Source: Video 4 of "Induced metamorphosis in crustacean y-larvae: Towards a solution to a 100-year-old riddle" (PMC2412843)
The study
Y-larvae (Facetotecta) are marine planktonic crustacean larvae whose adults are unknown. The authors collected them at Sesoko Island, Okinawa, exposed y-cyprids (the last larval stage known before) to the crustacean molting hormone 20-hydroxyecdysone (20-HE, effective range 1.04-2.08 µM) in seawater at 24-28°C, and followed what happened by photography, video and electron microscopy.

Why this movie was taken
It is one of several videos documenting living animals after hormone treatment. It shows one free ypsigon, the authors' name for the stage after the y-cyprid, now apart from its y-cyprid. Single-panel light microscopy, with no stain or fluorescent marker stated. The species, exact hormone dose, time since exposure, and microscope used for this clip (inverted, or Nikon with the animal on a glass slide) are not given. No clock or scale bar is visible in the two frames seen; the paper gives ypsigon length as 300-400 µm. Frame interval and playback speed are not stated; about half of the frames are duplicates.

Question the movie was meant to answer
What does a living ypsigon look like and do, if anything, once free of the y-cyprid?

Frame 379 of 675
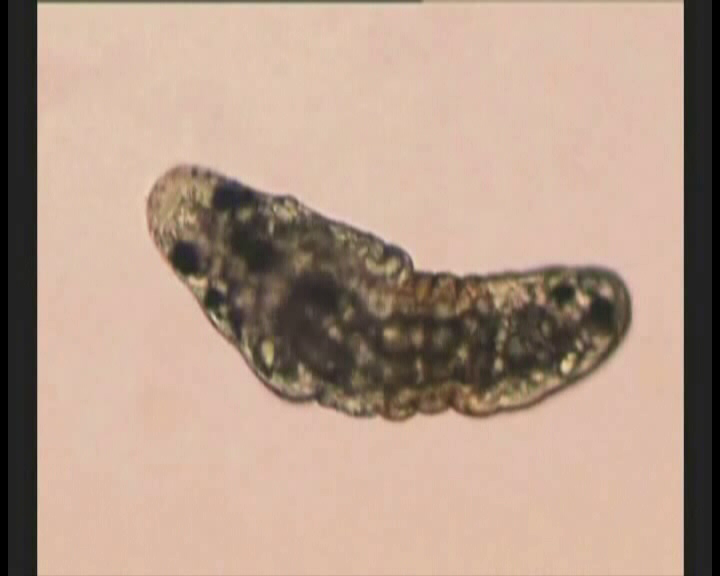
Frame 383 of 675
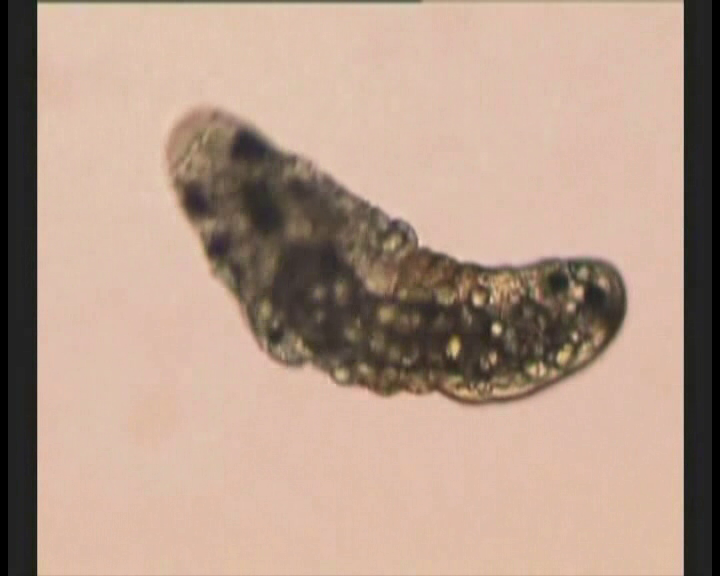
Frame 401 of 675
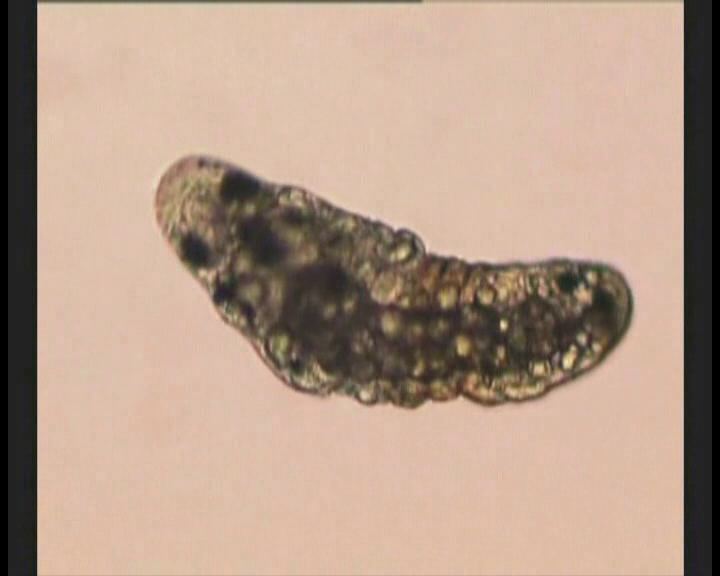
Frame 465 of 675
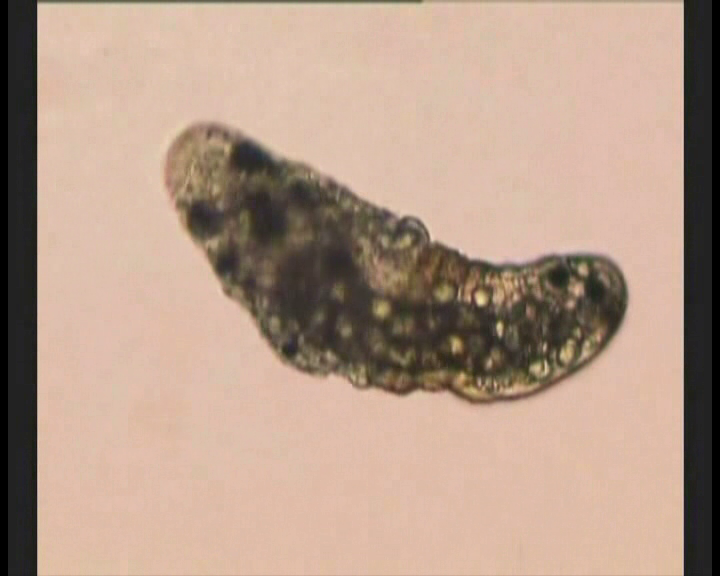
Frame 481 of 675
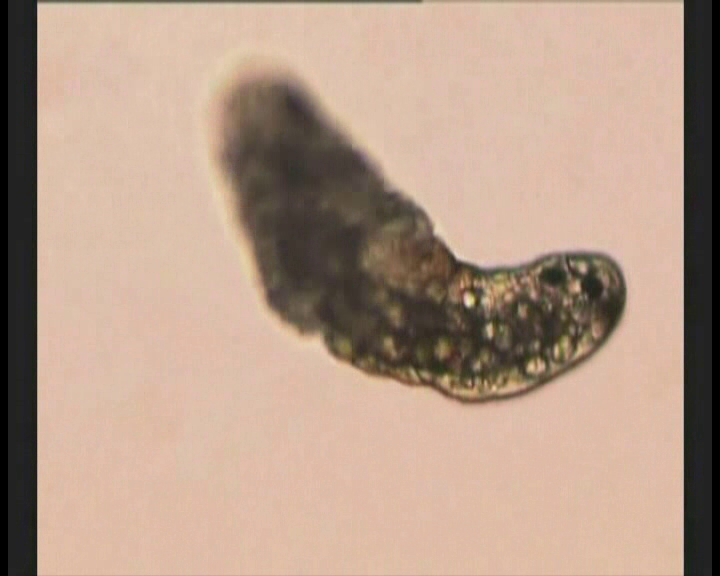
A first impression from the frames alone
A discrete inner mass seems to piston along the body, forward on contraction and back on extension. While the trunk is crimped (frames 379-465), the rounded front of a dark mass lies well inside the dense half, ahead of the concave-flank lobe. After extension (frames 597-617) a rounded front lies near or behind the lobe region, with a pale gap ahead of it. By frames 655-675 the contents have moved forward and the gap has nearly closed. The notes report only the final slide. If it is the same mass, the sliding is larger and linked to body length, as for a sac such as gut or yolk tissue loosely held in body fluid. In crawling caterpillars the gut is known to slide relative to the body wall. Here it could transmit pressure to the front. Tilt and uncertain identity of the lobe across frames are the main weaknesses.

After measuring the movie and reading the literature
Larva's inner mass slides inside its body wall
In the one slug-like crustacean juvenile filmed, the fatty mass inside the trunk slipped past the body wall: the wall shortened and lengthened over it, and in two spells the mass moved back or forward while the trunk wall stayed almost still.

What is missing comes first. One animal was usable; the other three ypsigon movies could not test the finding. The front of the mass could not be followed while the front half was blurred (about 477-541), and three-dimensional tracking, which would settle it, cannot be done here.

The ypsigon is a limbless, slug-like juvenile whose trunk holds a dark mass of cells full of fat globules, perhaps a vestige of the gut (Fig 1B and 2C). The first reader proposed that this mass pistons forward on contraction and back on extension.

Slip between mass and wall is real: it appears in all 4 phases measured. In the crimped trunk the front of the mass lies 88-95 px ahead of the lobe; after extension it lies 4-16 px behind it, and by frame 675 it is 21 px ahead. Most of this is the wall moving. The lobe travels about 140 px from the tail, the front only about 33 px, and the front does not retreat. Independent marks agree: in extension notches advance 46-65 px and globules 22-37 px, and dense tracking gives about 19 against 7-8 px. Contraction shows the wall drawn back over the contents in 325-373, though earlier contraction frames (291-325) are inconsistent.

In two spells the contents move while the trunk wall nearly stands still. From 617 to 675 they creep forward by 20 px in front, falling to about zero at the tail, while notches move 2 px or less, one 6. Taking the body as 300-400 µm, that is about 11-15 µm. Tilt would move both together. The gradient means stretch from a held tail, not a rigid plug. Over the same frames the trunk narrows by 3-4% at every threshold tried, which fits contents being squeezed forward, but cause was not tested and recoil remains possible. Earlier, from 173 to 271, the contents move back by 13-16 px as the left end reaches further out; wall marks there are few and title text overlies the upper trunk. This spell is nearer to the reader's idea than the frames cited.

So the slip is confirmed, the simple piston rule is not. I infer a wall loosely coupled to a tail-held mass; effects on the front end are untested. The paper describes peristalsis and the mass but not their relative motion, in text or any of its five figures. Gut sliding in caterpillars, recalled and not retrieved, makes this a new case of a known kind.

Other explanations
1. Tilt or focus only. Would carry notches and globules together. Against: late slide with wall notches 2 px or less (one 6) and inner points up to 20 px. About 5% for the late slide; may inflate the 379-597 front-to-lobe change.
2. Roll about the long axis. Moves globules across the body; the field is mainly lengthwise. A small roll could add to the narrowing. About 5-10%.
3. Lobe is a rolling fold, not a fixed mark. Tracked 461-675 with minimum NCC 0.85 and forward-back error under 5 px, but a fold can travel. About 20% for the size of the lobe shift; separate notches still show slip.
4. Passive elastic recoil as the cause of the late slide, rather than squeeze. Not excluded; narrowing during the slide favours squeeze. About 30%.
5. True piston tied to body length, forward on contraction and back on extension. Against: tail-to-front distance rises throughout 379-675 and the late forward slide comes after extension at near-constant length (536-543 px). For: the earlier backward slide (173-271) comes as the left end reaches further out. About 15%.

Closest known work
Nearest opened: PMC2412843 (read). Same animal, same mass, body movement described; left as new is the measured slip between mass and wall, in both directions, and the trunk narrowing during the forward slide.
PMC2678073 (passages read): ypsigon compared with the self-motile rhizocephalan vermigon; no inner movement in those passages.
PMC9671813 (passages read): ypsigon named as a stage of unknown role.
PMC10075400 and PMC5210696 (opened, searched for piston, visceral and gut terms): no match.
From memory only, not retrieved: crawling Manduca caterpillars whose gut moves out of phase with the body wall ('visceral-locomotory pistoning', about 2010). Same: contents slide relative to wall. Different: there the gut leads in a legged, segmented insect; here the contents lag the wall in extension, in a limbless unsegmented juvenile.

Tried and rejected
Piston going back on extension within 379-675: rejected, tail-to-front distance never shortens beyond marking error. Pure tilt: rejected for the late slide. My first idea that the trunk outline hardly changes in the late slide: wrong, it narrows 3-4%. Repeat in S2, S3 and S5: uninformative (a check partly failed, rerun). Not run or not possible: tracking the front through blurred frames, three-dimensional imaging, wall and lipid labels.

